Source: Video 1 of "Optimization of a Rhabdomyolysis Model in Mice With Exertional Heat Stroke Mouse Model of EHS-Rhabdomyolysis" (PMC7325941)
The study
The authors expose young adult male C57BL/6J mice to heat and humidity, with forced running (exertional heat stroke, EHS) or at rest (classical heat stroke, CHS), and compare them with sham groups that run (SHE) or rest (SHR) without heat stress. They examine muscle, kidney and blood.

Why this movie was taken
It is part of a comparison of skeletal muscle calcium across the four groups, with one movie per group. The file does not say which group this one is; the paper lists them as SHR, SHE, CHS, EHS, so the group is unsure. Live anaesthetised mouse, calf muscle exposed through a skin incision and held by a suction cup, intravital 2-photon microscopy, imaged 6 h after heat stroke onset in the heat stroke groups. Green: Fluo-4 AM, injected by tail vein, brighter with more intracellular calcium. Red: rhodamine B-dextran, labelling blood vessels. Single panel, 200 frames; printed clock runs from 0 to 17 min 52 s, about 5.4 s per frame. Scale bar 10 µm; axes in µm.

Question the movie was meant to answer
What is the level and location of the calcium signal in the muscle of this group, and does it change during imaging?

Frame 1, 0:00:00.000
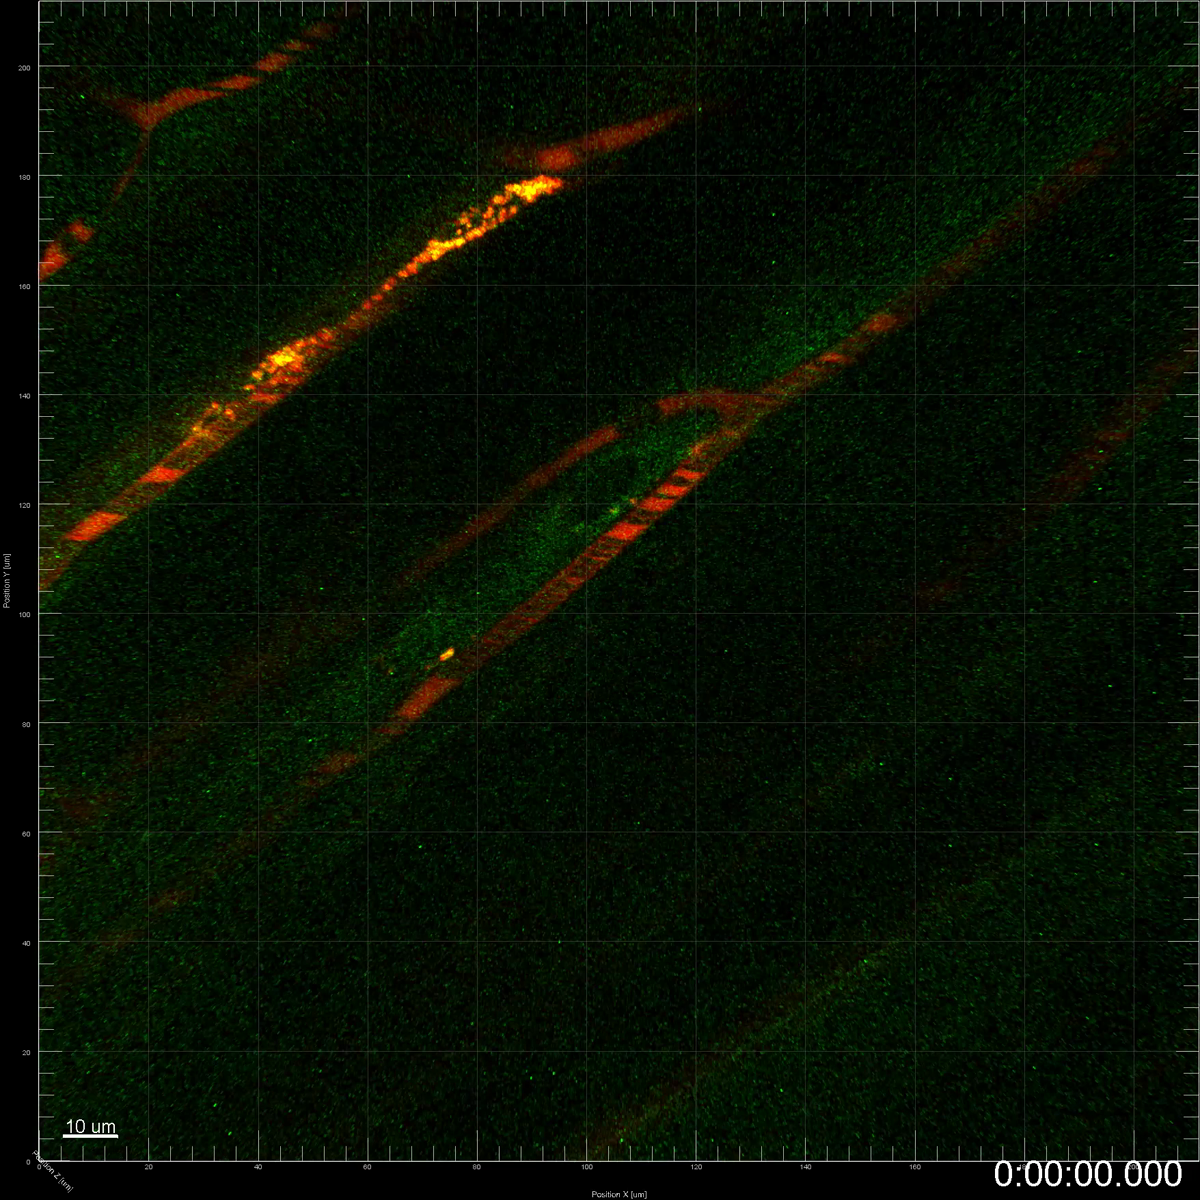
This is living calf muscle: long, multinucleated fibres fed by capillaries that run alongside them. At rest, a fibre keeps cytosolic calcium near 0.1 µM because SERCA pumps return it to the sarcoplasmic reticulum; excitation opens RyR1 channels, and the released calcium drives contraction. Heat could disturb this balance through leaky RyR1, ATP-starved pumps or damaged membranes, so the movie asks whether Fluo-4 reports raised calcium in the fibres, and whether it changes.

At this moment the fibres look quiet. Their broad interiors between the capillaries are nearly dark, with only a faint Fluo-4 haze along a few strips, strongest between the two arms of a forked capillary. That fits low resting calcium, but uneven loading of dye delivered by blood could also explain it.

The capillaries hold rhodamine-dextran in their plasma. Its slanted, broken bands probably reflect red cells, which exclude the dextran, passing while the laser scans, so the vessels are likely perfused.

The strongest signal comes from granules clustered along one capillary, bright in both channels. They probably lie in perivascular cells, such as macrophages that have taken up dextran, or are autofluorescent lipofuscin; they are not clear evidence of high fibre calcium. The fibres' low signal would suit a sham animal, but cannot identify the group.

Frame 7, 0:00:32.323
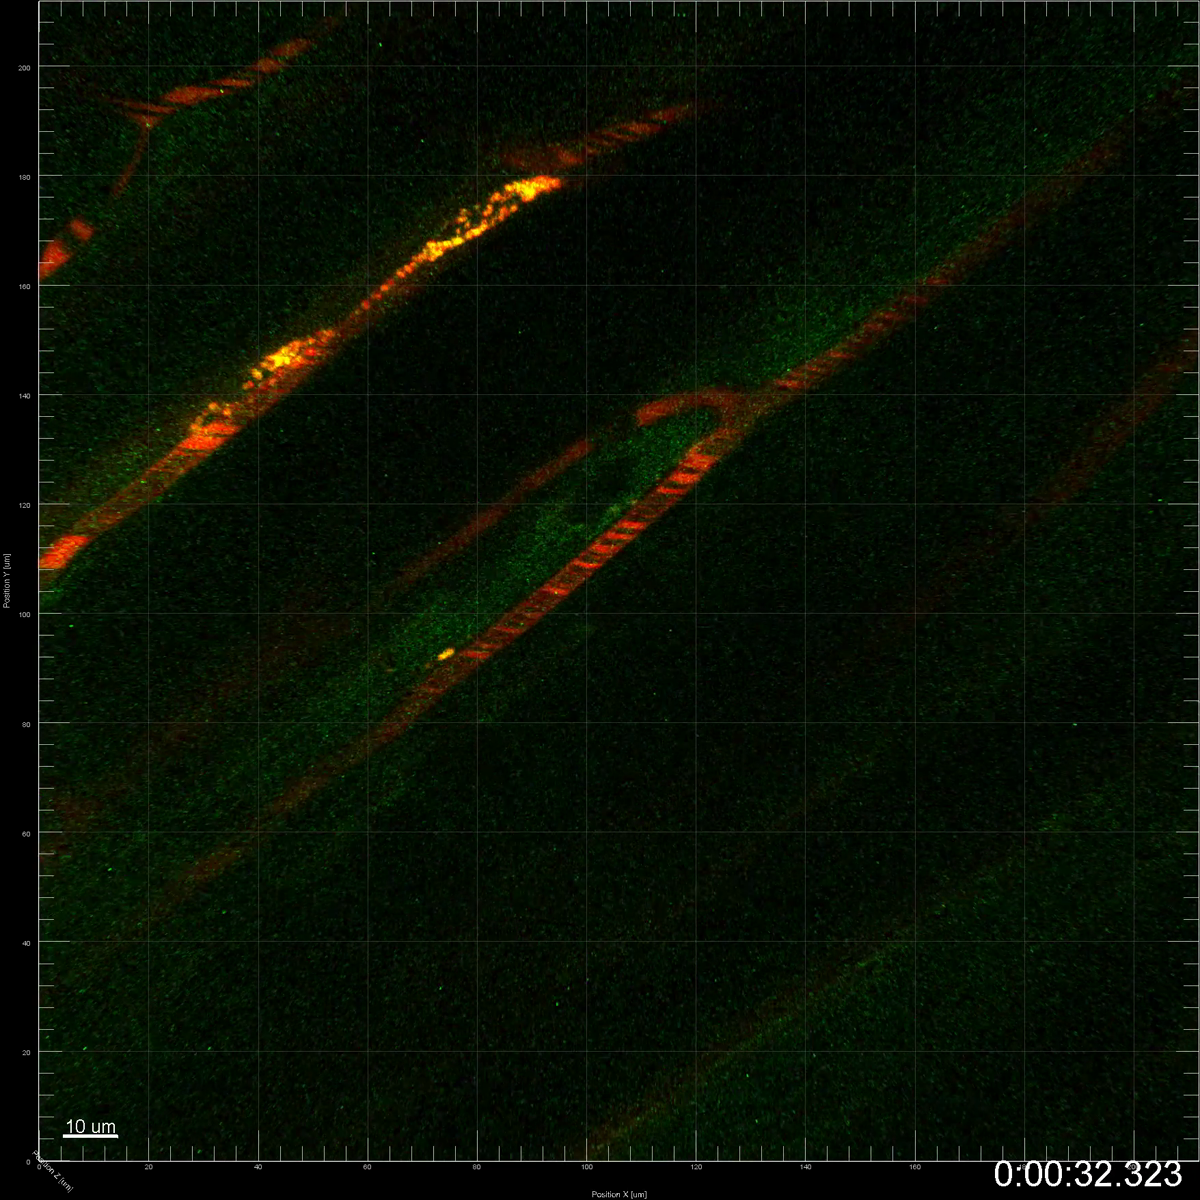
The fibres hold their calcium steady over these 32 seconds. Fluo-4 stays as a faint haze in the same strips, and no fibre brightens, twitches or passes a calcium wave. Scans 5.4 s apart would miss a single twitch transient, which lasts well under a second, but they should catch a sustained rise.

Blood keeps moving through most capillaries. The dextran bands are rearranged in every scan, and the lower arm of the fork now shows a fine, regular series of gaps, probably a train of red cells. This supports the earlier reading of perfusion, though the scans are too sparse to give speed.

Flow is uneven. In the fork's upper arm, a gap about 9 µm long first lies some 9 µm nearer the fork, then moves away from it in every scan, about 14 µm over the last 22 s. If the nearer gap is a newly arrived cell rather than the first one pushed back, this arm is being fed slowly from the fork. Two plasma segments in a small vessel near the edge stay fixed, so that vessel may be stalled, or may simply dip out of focus.

The granules stay put while blood passes, so they belong to resident or firmly attached cells, not circulating ones.

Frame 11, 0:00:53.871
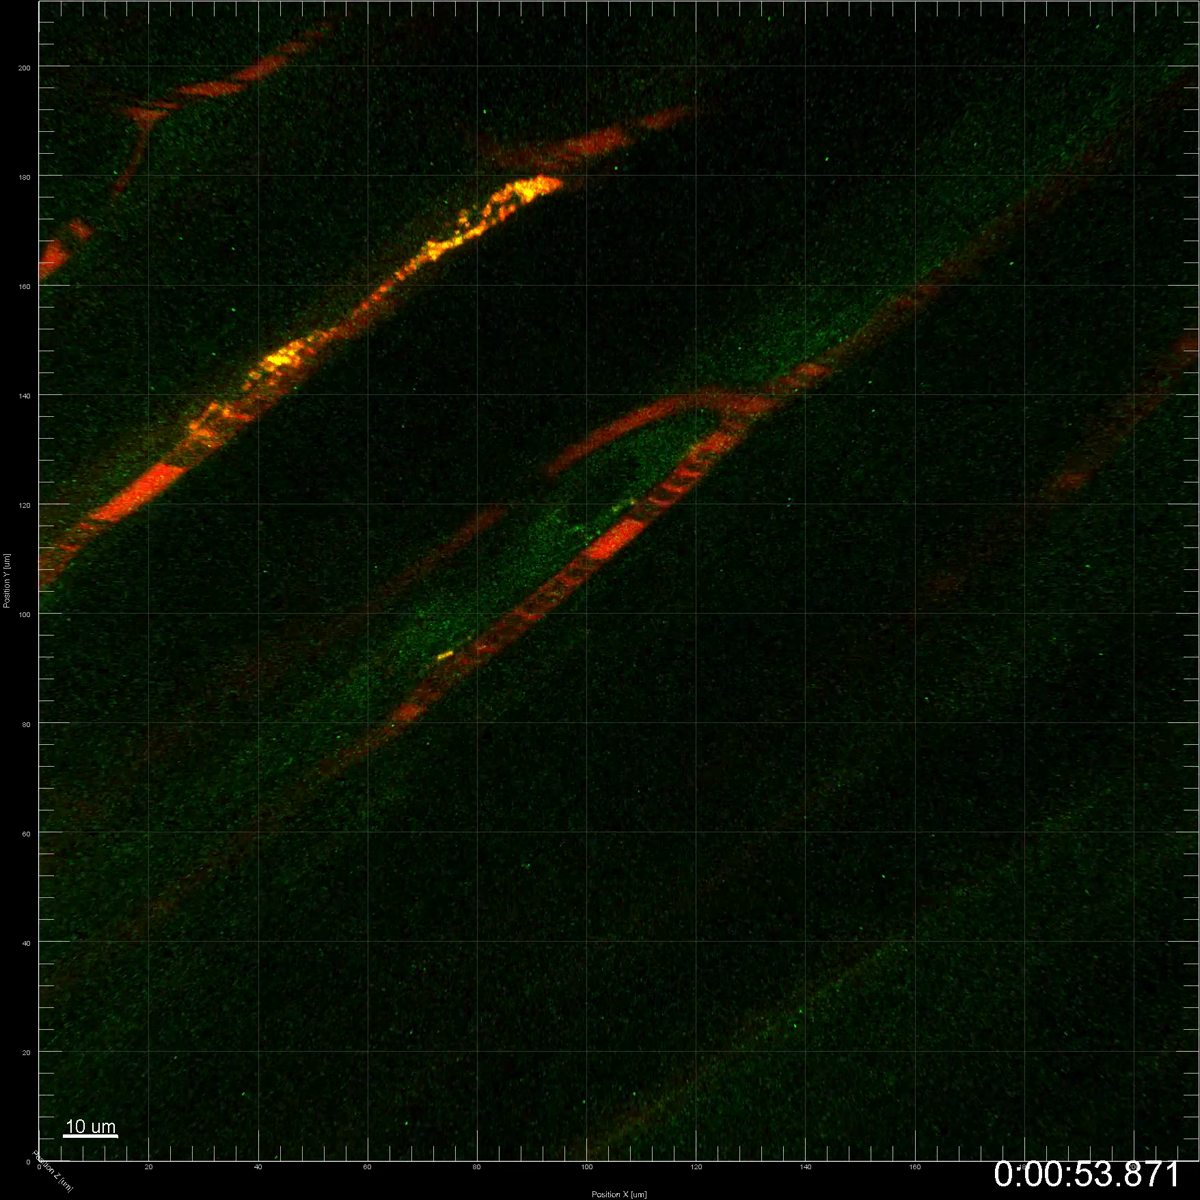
The fibres still show no sustained calcium change: Fluo-4 keeps the same faint pattern beside and between the capillaries, with nothing beyond scan-to-scan flicker. Resting uptake and release therefore appear balanced, although intensity alone does not give the calcium concentration.

The capillaries, by contrast, have uneven, stop-and-go flow. In the fork's upper arm, the gap in the dextran moves nearly 20 µm away from the fork within one scan interval, then barely shifts for about 16 s. If it is the same gap, the cell or clump behind it is not permanently stuck; pressure probably moved it briefly before flow slowed again. A different cell stopping there is also possible.

In the lower arm and the granule-lined capillary, closely spaced bands give way at times to longer bright plasma stretches, so red cells probably arrive in irregular groups. The small edge vessel's two plasma segments still have not moved, which strengthens the case for a stall there.

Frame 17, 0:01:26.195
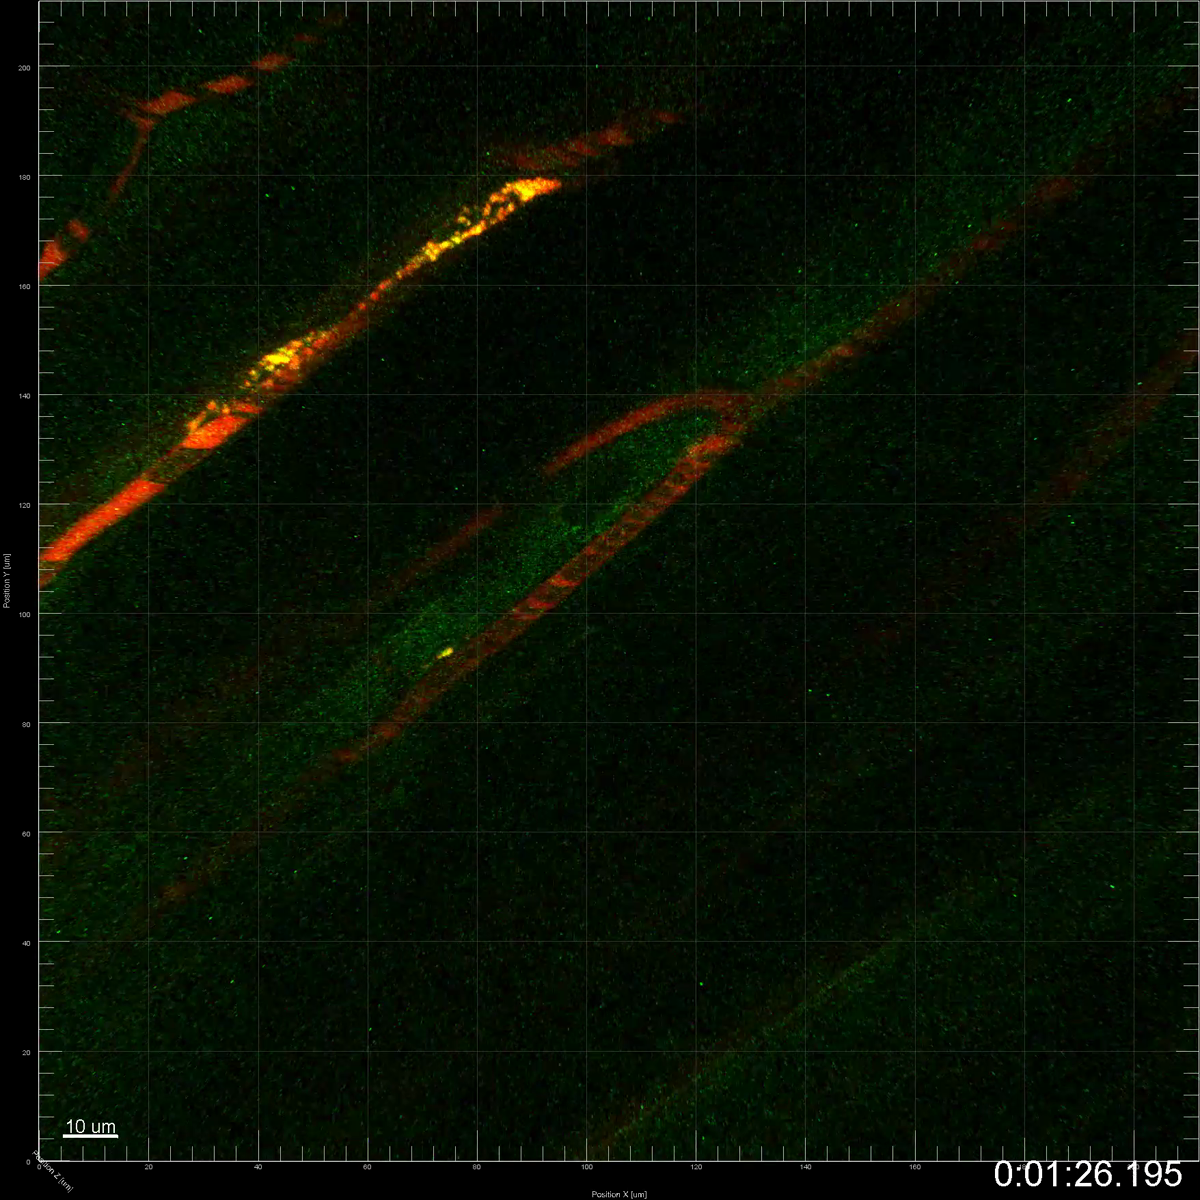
The fibres still keep calcium steady. Fluo-4 shows the same faint haze beside and between the forked capillaries, so nearly 90 seconds have passed without a sustained release or a visible contraction.

Blood distribution keeps changing around this quiet tissue. In the fork's upper arm, the dextran gap holds for one scan, then lies about 16 µm farther from the fork. A shorter gap next appears nearer the fork, about 30 µm along the arm, and within two scans has moved out to where the first one rested. The different lengths suggest two cells passing in turn rather than one cell rocking to and fro, so this arm probably receives cells from the fork in short pushes; sparse scans leave some doubt.

The lower arm alternates between widely spaced plasma segments and tightly packed fine bands, consistent with red cells arriving in irregular groups. The granule-lined capillary now holds a plasma column about 25 µm long, probably a temporary red-cell-poor stretch. The small edge vessel's segments remain fixed while bands change in the branched capillary nearby, so any stall is local.

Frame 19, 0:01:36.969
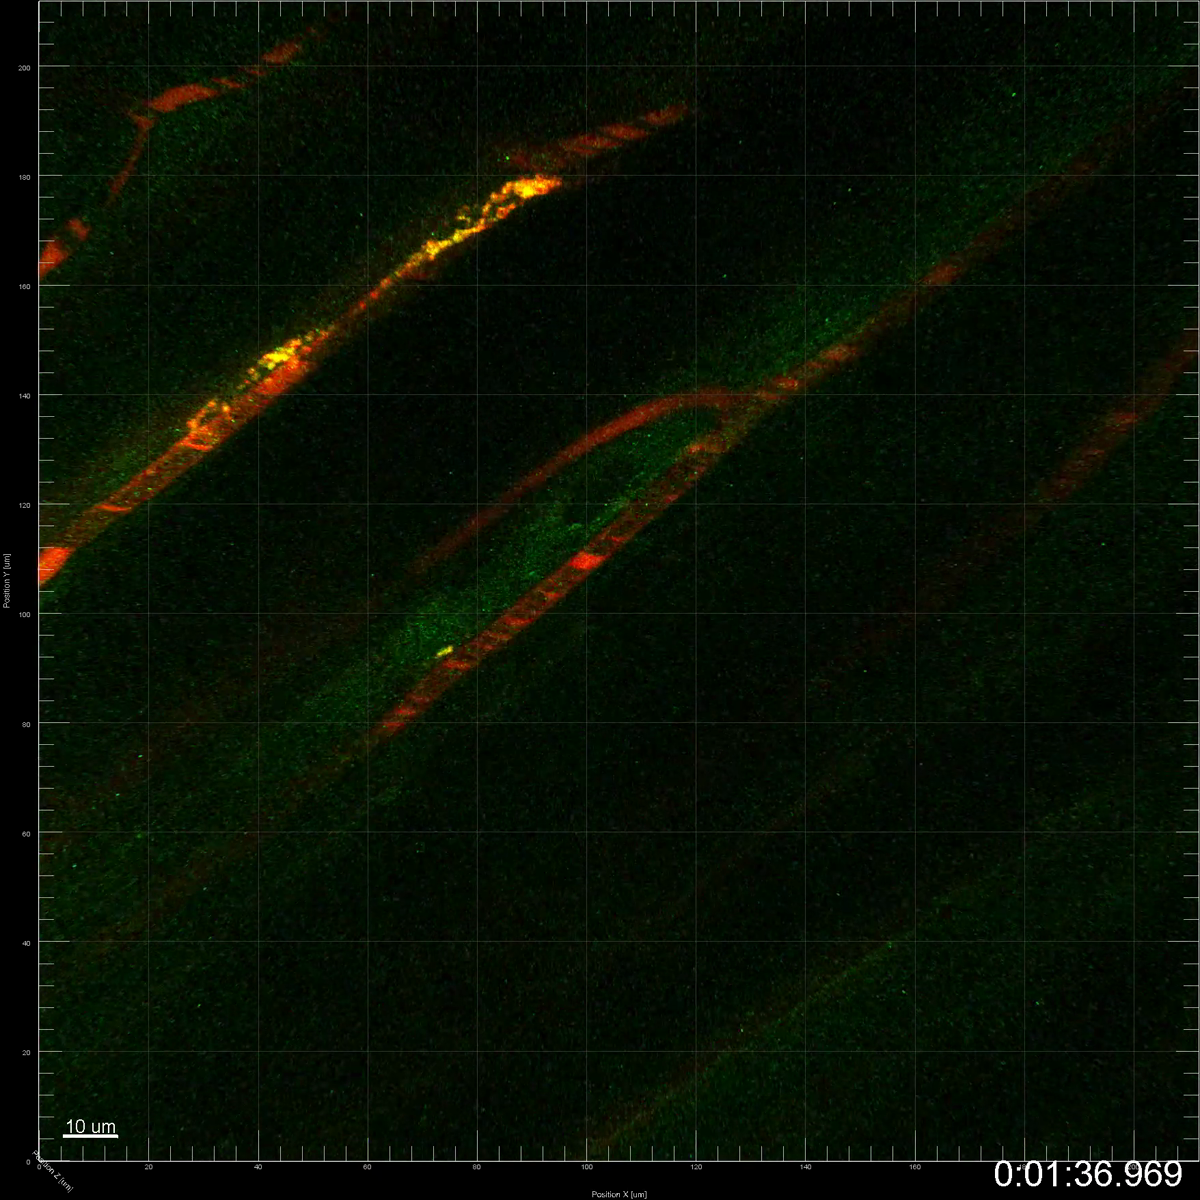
The fibres' calcium stays steady, with no sustained rise in Fluo-4, but one of the capillaries beside them changes state. In the fork's upper arm, the dextran gap holds its place for one scan and is gone in the next, leaving a continuous plasma column that runs from the fork until the vessel fades out of focus. The cell or clump has therefore left the visible stretch, which fits the earlier view that it was not firmly stuck. A brief pressure difference probably moved it, but the direction is unknown.

That arm still lacks the bands seen in the lower arm, so it probably carries mainly plasma while most red cells take the other branch. Red cells are known to divide unevenly at capillary forks, favouring the faster branch.

In the granule-lined capillary, the long plasma column is gone within one scan, and finely banded, dimmer blood then fills much of its place, supporting a passing red-cell-poor stretch. The small edge vessel's segments remain fixed.

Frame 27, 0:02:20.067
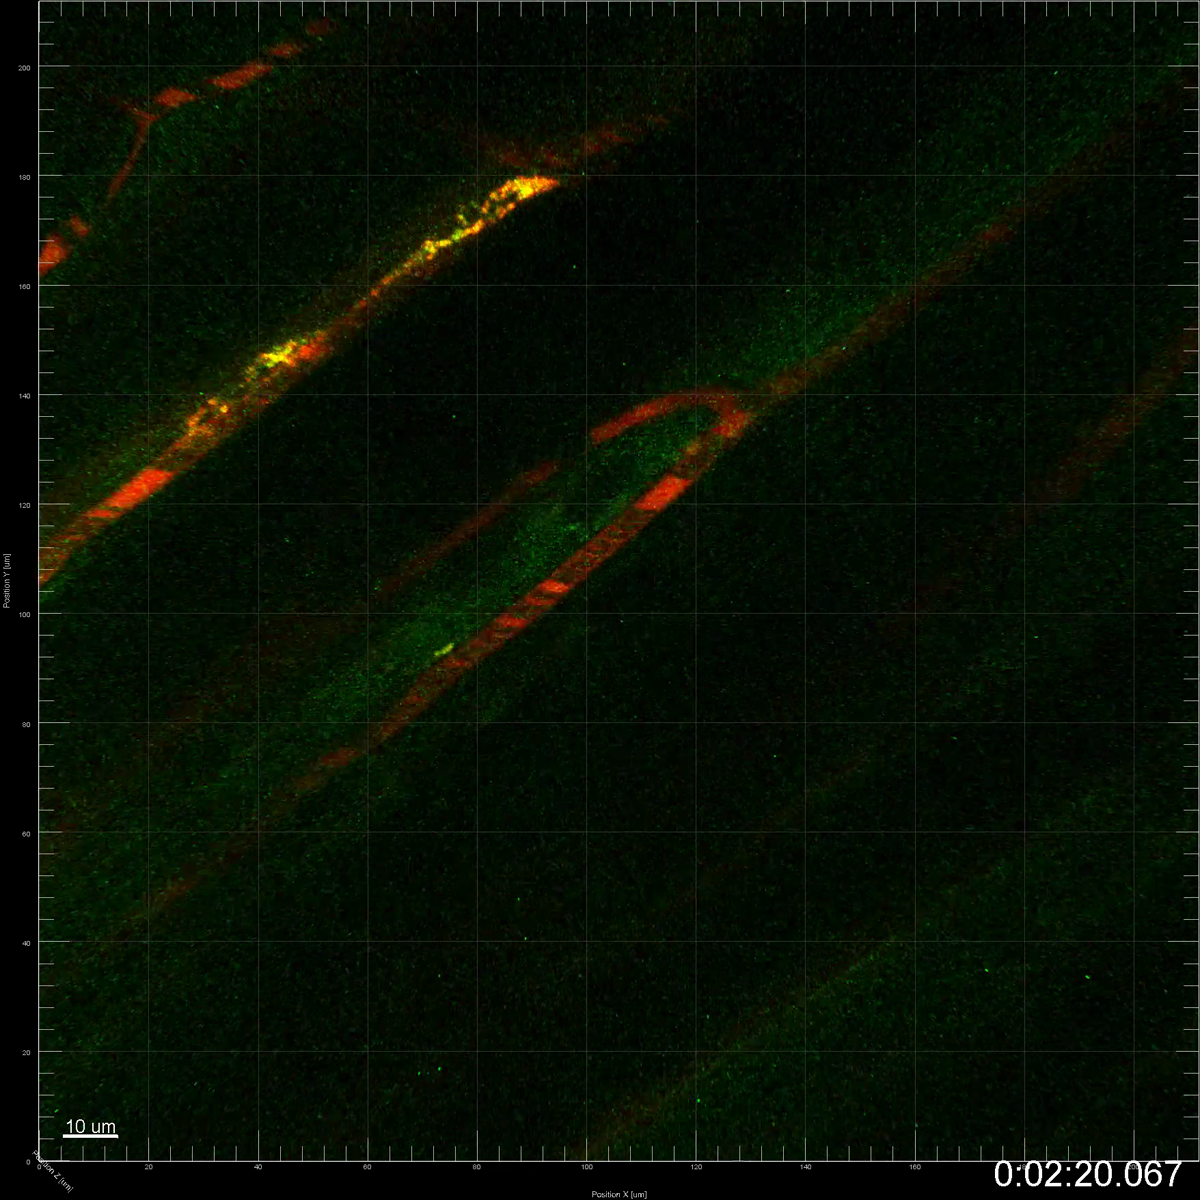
The fibres keep calcium low and steady through another 43 seconds: the Fluo-4 haze stays faint, in the same strips, with no wave or contraction. The tissue signal still gives no sign of progressive calcium overload.

The fork's upper arm takes in more cells. A gap appears close to the fork 5 s after the plasma column was continuous; one scan later the clear gap lies about 35 µm farther along, and after another scan a gap is again near the fork. This last one moves roughly 24 µm away by now. If it is one cell, it averages about 1 µm/s, against about 240 µm/s in flowing capillaries of resting rat muscle (PMC8087980). So this arm probably receives blood slowly from the fork, one cell at a time, in uneven pushes. At about 8 µm long, the gap would fit a red cell or a leukocyte squeezing along the wall.

The granule-lined capillary and lower arm keep reshuffling their plasma segments, while the edge vessel's two segments stay fixed. The granules also hold their places, but their dextran-channel signal has fallen by at least a fifth while their Fluo-4-channel signal has barely changed. Bleaching is the simplest reading, and it argues against a calcium change in them.

